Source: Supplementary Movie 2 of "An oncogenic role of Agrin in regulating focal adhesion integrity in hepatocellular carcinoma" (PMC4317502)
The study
The authors compare surface proteins of liver cancer and non-tumorigenic liver cells, then lower or restore Agrin, a secreted and cell-surface proteoglycan, in human liver cancer lines and test cell behaviour, signalling and tumour growth.

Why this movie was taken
It is the knockdown half of a pair; Movie 1 shows cells with control shRNA. The cells here are MHCC-LM3, a metastatic human hepatocellular carcinoma line, transduced with Agrin shRNA, cultured in glass-bottom dishes for 12-16 h and filmed live at 37 °C by differential interference contrast (DIC) on a confocal microscope. There is no fluorescent marker; grey shading is optical relief. Single panel, 7 frames; the printed clock runs from 0 to 1 min 10 s, so about 12 s apart on average. No scale bar is shown. Black arrows are drawn on the frames; the movie caption does not explain them, but in the related figure arrows mark membrane ruffles/protrusions.

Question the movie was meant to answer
What do the cell edges and surface membrane, including any ruffles or protrusions, look like and do over about one minute in cells with Agrin knocked down?

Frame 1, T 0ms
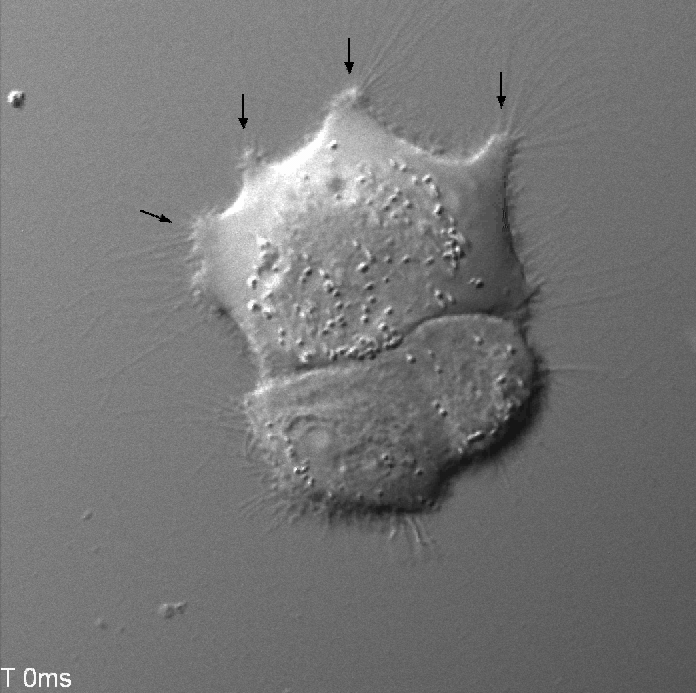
These liver cancer cells sit as a small island of two or probably three, pressed together along tight borders and attached to glass. A carcinoma cell edge normally balances two processes: Arp2/3-driven actin polymerisation pushes out lamellipodia, which can lift into ruffles, while actomyosin contraction pulls inward against integrin adhesions. Agrin, on the surface and in the matrix, can engage receptors such as LRP4 and integrins, so losing it could plausibly weaken the adhesion signalling that feeds protrusion. The movie tests how active the edge is without it; one minute is long enough for ruffles to form and fold back.

At the start, the edge looks held under tension rather than broadly advancing. The largest cell's free margin bows inward between pointed corners, as expected where contractile cortex is strung between adhesions. Fine, fairly straight fibres radiate far beyond the cells; they are probably retraction fibres left as the margin withdrew from a wider footprint, although some, especially the short fringe, may be filopodia. The arrows point to corners with small, rough membrane tufts, the best candidates for ruffling, and no wide lamellipodium is evident. Refractile granules, probably lipid droplets or lysosomes, crowd the cell interior and leave the periphery smooth. A single frame cannot show whether the tufts are active.

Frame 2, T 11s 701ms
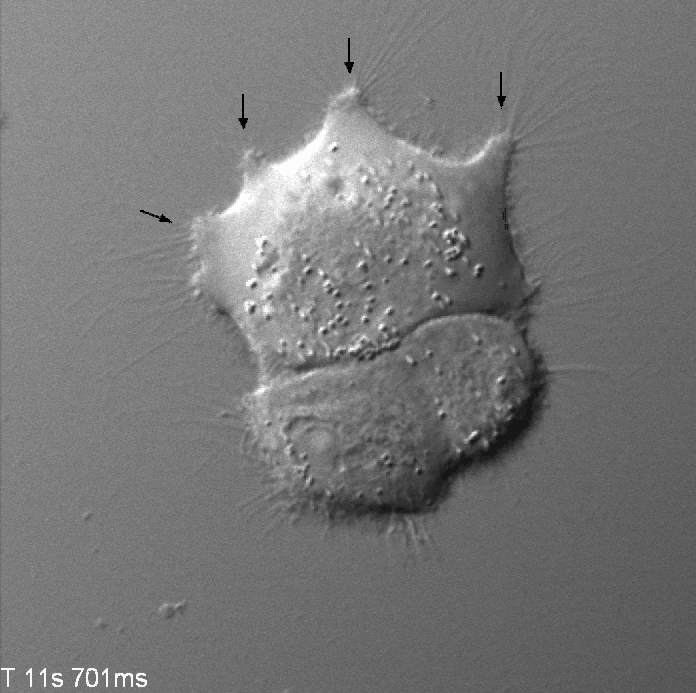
Over these 12 seconds, the largest cell mainly moves organelles behind a free margin that holds still. On the side away from the left-hand arrow, a small outlying pair of refractile granules crosses the smooth periphery inward, by roughly two granule widths, toward the group at the rim of the granular cell body. That group, already stretched along the rim, crowds into rounder clumps. A step that long is probably a short motor-driven run on a microtubule, while smaller shifts elsewhere may be jostling by the active cytoplasm, so the cell appears metabolically alive and its quiet margin is unlikely to mean that it is dying.

The inward-bowed margins and pointed corners keep their positions, so contraction and adhesion appear balanced. The tufts at the arrows change only slightly, with no sheet lifting or folding back, and the long fibres at the corners stay in place, as anchored retraction fibres would. The short fringe at the base of the flatter neighbouring cell is less stable: two straight fibres there become linked near their outer ends and lose their crisp outline. Twelve seconds is still too short to rule out slow or intermittent ruffling.

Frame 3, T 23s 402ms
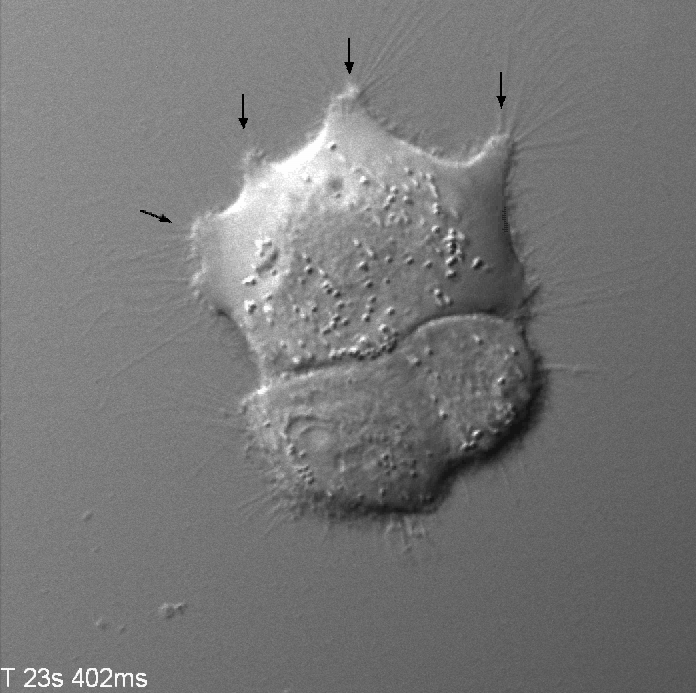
The cells' free fibres are now moving while the largest cell's margin stays still. On a straight fibre that reaches out from the rounded neighbour, a kink appears well away from the cell body. At the base of the flatter neighbour, the fringe fibres grow knobbed and bent, and the bar linking two of them sits nearer the margin. Buckling or folding of actin-filled filopodia or loosely held retraction fibres could produce such kinks (buckling is documented in filopodia of other cells, PMC8960877); DIC cannot show the actin itself.

Inside the largest cell, the granule group beside the smooth periphery settles back into a column much like its starting form. Its outlying neighbour moves a little closer, and a small granule farther out is gone from its place; one now sits beside that neighbour, so it may have run inward too. Most granules over the cell centre and along the cell-cell border keep their pattern, which favours local transport with many granules tethered or confined.

At the arrows, the tufts alter slightly in texture but neither spread nor fold back, and the bowed margins and corners hold. After 23 seconds there is still no clear ruffle cycle, so net protrusion appears low, although actin could be turning over without moving the edge. Only matched control cells can show whether Agrin loss is responsible.

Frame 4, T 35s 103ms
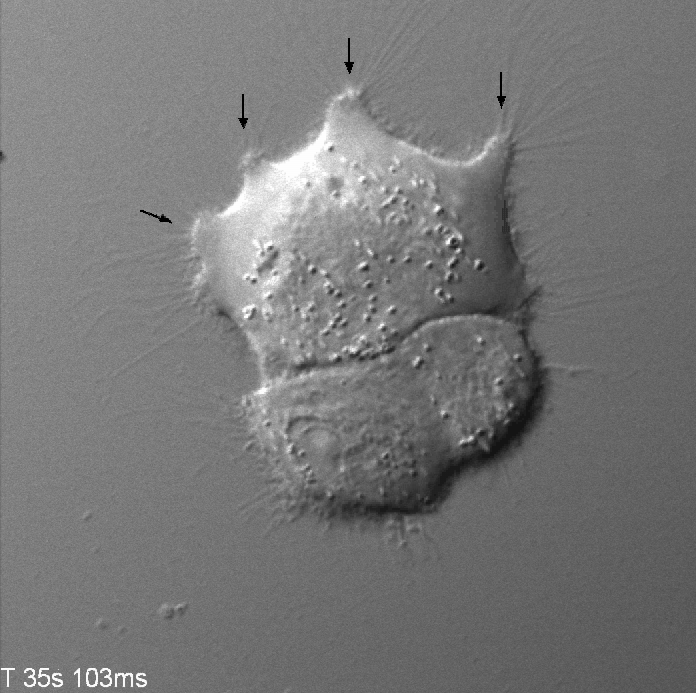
The fibres around the two smaller cells are drawing inward while the largest cell's margin holds. The kink on the rounded neighbour's fibre has moved slightly toward its cell. At the flatter neighbour's base, the bar and the terminal knob on the fringe fibres both sit closer to the margin, by about half a granule width. Inward travel on separate fibres of two cells is what actin retrograde flow or shortening of the fibres would give; drift of the field would have carried the outlines along too.

The largest cell keeps reshuffling organelles in one place. The column beside the smooth periphery loosens into a slightly curved chain, with a single prominent granule where several were packed, although the band as a whole keeps its length. Its outlying neighbour and most granules over the cell centre barely move, and small changes in focus height could account for some brightening or fading.

At the arrows, the tufts on the topmost corner and the corner to its left look slightly lower, and the left-hand tuft has a smoother rim; no sheet rises or travels back, so this is not a convincing ruffle. The bowed margins, long corner fibres and cell-cell borders stay in place, consistent with stable adhesions bearing steady tension. By about 35 s, low edge advance looks sustained in the largest cell.

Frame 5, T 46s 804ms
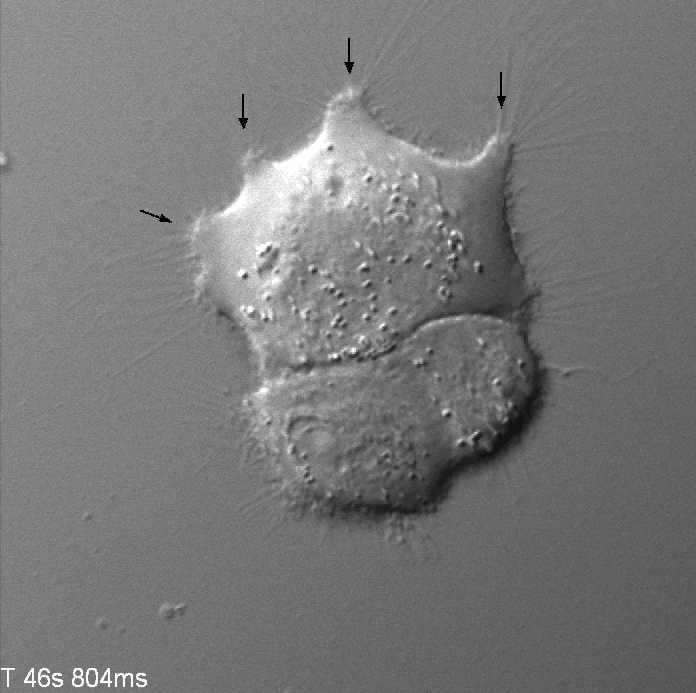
The rounded neighbour's fibre now shows clear inward movement: its kink has sharpened and advanced toward the cell by more than half a granule width, while the fibre beyond it keeps reaching outward. The fringe at the flatter neighbour's base draws in at a similar pace, its knob and linking bar again nearer the margin. Inward motion of features along a fibre suggests actin retrograde flow, or folds being reeled in, and means these fibres are not merely inert remnants. In other cells, particles riding filopodia and retraction fibres are carried to the cell body by such flow (PMC2518865).

In the largest cell, the prominent granule beside the smooth periphery gives way to several small ones, and granules below it partly fill the gap to the small group farther down. The band has therefore reorganised within its bounds rather than gathered into a clump. On the opposite flank, a close pair gives way to one distinct granule slightly nearer the edge, and granules toward the topmost corner also rearrange; those over the centre largely keep their pattern.

At the arrows, the tufts change only in fine texture, with no sheet lifting or folding back, and the bowed margins hold. With granule traffic and fibre movement continuing, general cellular shutdown is an unlikely explanation for the quiet edge.

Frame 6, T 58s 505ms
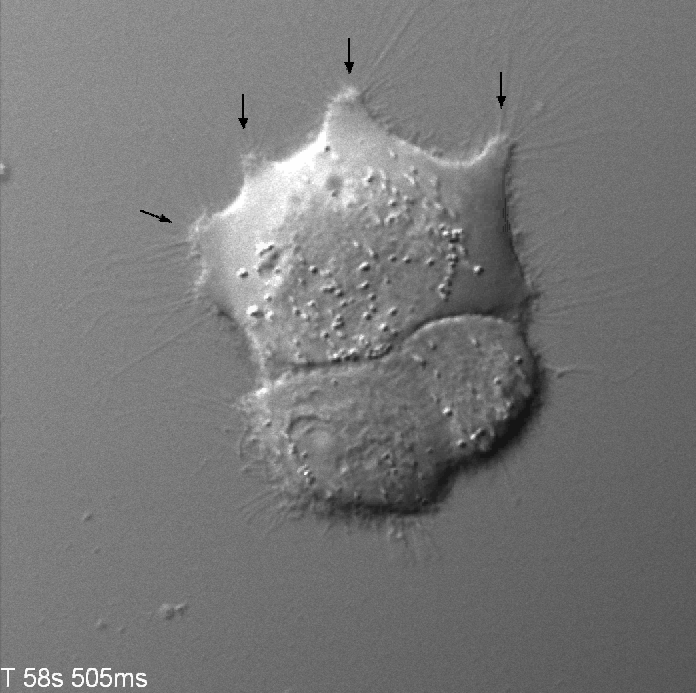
The smaller cells keep working their edges while the largest cell's margin stays put. The kink on the rounded neighbour's fibre moves inward again by nearly a granule width; the fibre beyond it is still visible, so the fibre has not simply been withdrawn. The fringe knob and bar at the flatter neighbour's base are also closer to its margin. On that cell's outer flank, a thin curved edge now stands out beyond the cell. It could be the rim of a small protruding flap or a bent fibre, and it is the best candidate so far for local protrusion.

In the largest cell, the granules beside the smooth periphery form a nearly continuous file that reaches the small group below, while the outlying neighbour stays put. They may share a microtubule track, but the file also follows the rim of the granular cell body, where the group has lain since the start, so confinement at that boundary could align them too. A gap opens in the row packed along the cell-cell border, so those granules are confined but mobile.

At the arrows, the tufts differ only in texture and slightly in height, and the bowed margins and corners hold. After nearly a minute there is still no convincing ruffle there, which leaves slower protrusion untested.

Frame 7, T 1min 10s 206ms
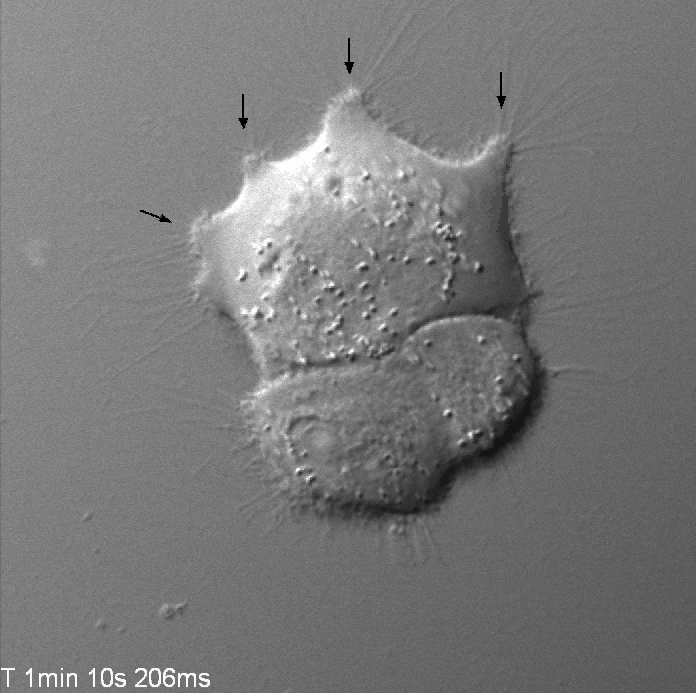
The rounded neighbour's fibre has carried its kink almost to the cell margin, about two granule widths inward from where it appeared at 23 s. At the flatter neighbour's base, the fringe has collapsed to knobs close to the edge, and beside them straight, thin fibres stand out again where the earlier ones lay. Fine fibres may have re-extended or been pulled straight; either way, the fringe is being remodelled. On that cell's outer flank, the curved edge is gone and a straight process lies there instead, so a flap may have folded down or a fibre straightened. Fibres nearby stay sharp, which makes a focus shift a less likely explanation.

The largest cell ends as it began, with organelles moving behind a steady margin. Granules beside the smooth periphery bunch at the upper end while a thin tail keeps its course, and those along the cell-cell border have separated into small clumps, supporting loose confinement there.

At the arrows, the tufts keep their positions but the two on the left have gradually changed form. Over 70 seconds no broad sheet advances or folds back, so protrusion is low at the arrowed corners, while thin fibres elsewhere remain active. This could fit weaker protrusive signalling after Agrin loss, but sampling every 12 seconds could miss very brief ruffles, and the cause requires matched control cells.

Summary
These Agrin-knockdown liver cancer cells form a compact island whose main outline holds for 70 seconds while organelles and thin surface fibres keep moving. The largest cell's inward-bowed margins and pointed corners persist from 0 s to 1 min 10 s, suggesting contractile cortex strung between stable adhesions. Long fibres at its corners stay in place and are probably retraction fibres left before filming. The smaller cells are less quiet. On a fibre from the rounded neighbour, a kink appears at 23 s and moves steadily inward, nearly reaching the cell by 1 min 10 s. Knobs and a linking bar on the flatter neighbour's basal fringe move inward at a similar pace, and straight fibres stand out there again at the end. This is probably actin retrograde flow or folding of the fibres. Inside the largest cell, an outlying pair of refractile granules (probably lipid droplets or lysosomes) runs inward in the first 12 s. Granules beside the smooth periphery reshuffle within a band that is elongated throughout, while many central ones barely move, so transport is local and the cells look alive.

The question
The movie answers partly. The largest cell's edge is smooth and concave between corners bearing small, rough tufts. Those tufts change in texture, gradually in shape and slightly in height, but no broad sheet advances, lifts or folds back at any arrow. Away from the arrows the surface is active: fibre features travel inward by about two granule widths in 47 s, and a curved edge on the flatter neighbour's outer flank, also seen in other forms earlier, stands out at 58 s and is replaced by a straight process at the end. So broad ruffling is low, but thin protrusions are not frozen. Twelve-second sampling could miss brief ruffles, and one minute could miss slow protrusion. The control movie is no matched comparison, since it is sampled once a minute, carries a fluorescent label and shows other cells. The effect cannot be attributed to Agrin loss without matched controls and replicates.

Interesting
First, features on fibres of two cells move inward at similar speed while the outlines hold. If the largest cell is 30-40 µm across (no scale bar is shown), this is roughly 2-3 µm per minute, within the 1-5 µm per minute reported for actin retrograde flow on cell protrusions (PMC2518865). I am fairly confident of the motion and moderately confident of the cause. An F-actin reporter with photobleached marks, then blebbistatin or cytochalasin, would test it.

Second, granules beside the smooth periphery stay in one elongated band. They may share a microtubule bundle, or simply collect at the rim of the granular cell body. Confidence is low, because identities are uncertain between frames. Faster imaging with tubulin and organelle markers, then nocodazole, would separate these.

Third, long corner fibres stay fixed while short fringe fibres remodel, so anchorage may differ between them. Other work reports fragmented focal adhesions after Agrin depletion in liver cancer cells (reviewed in PMC5836077), which DIC cannot show. Filming with an integrin or paxillin label and Agrin re-expression would test whether weaker adhesion explains the loose fibres.

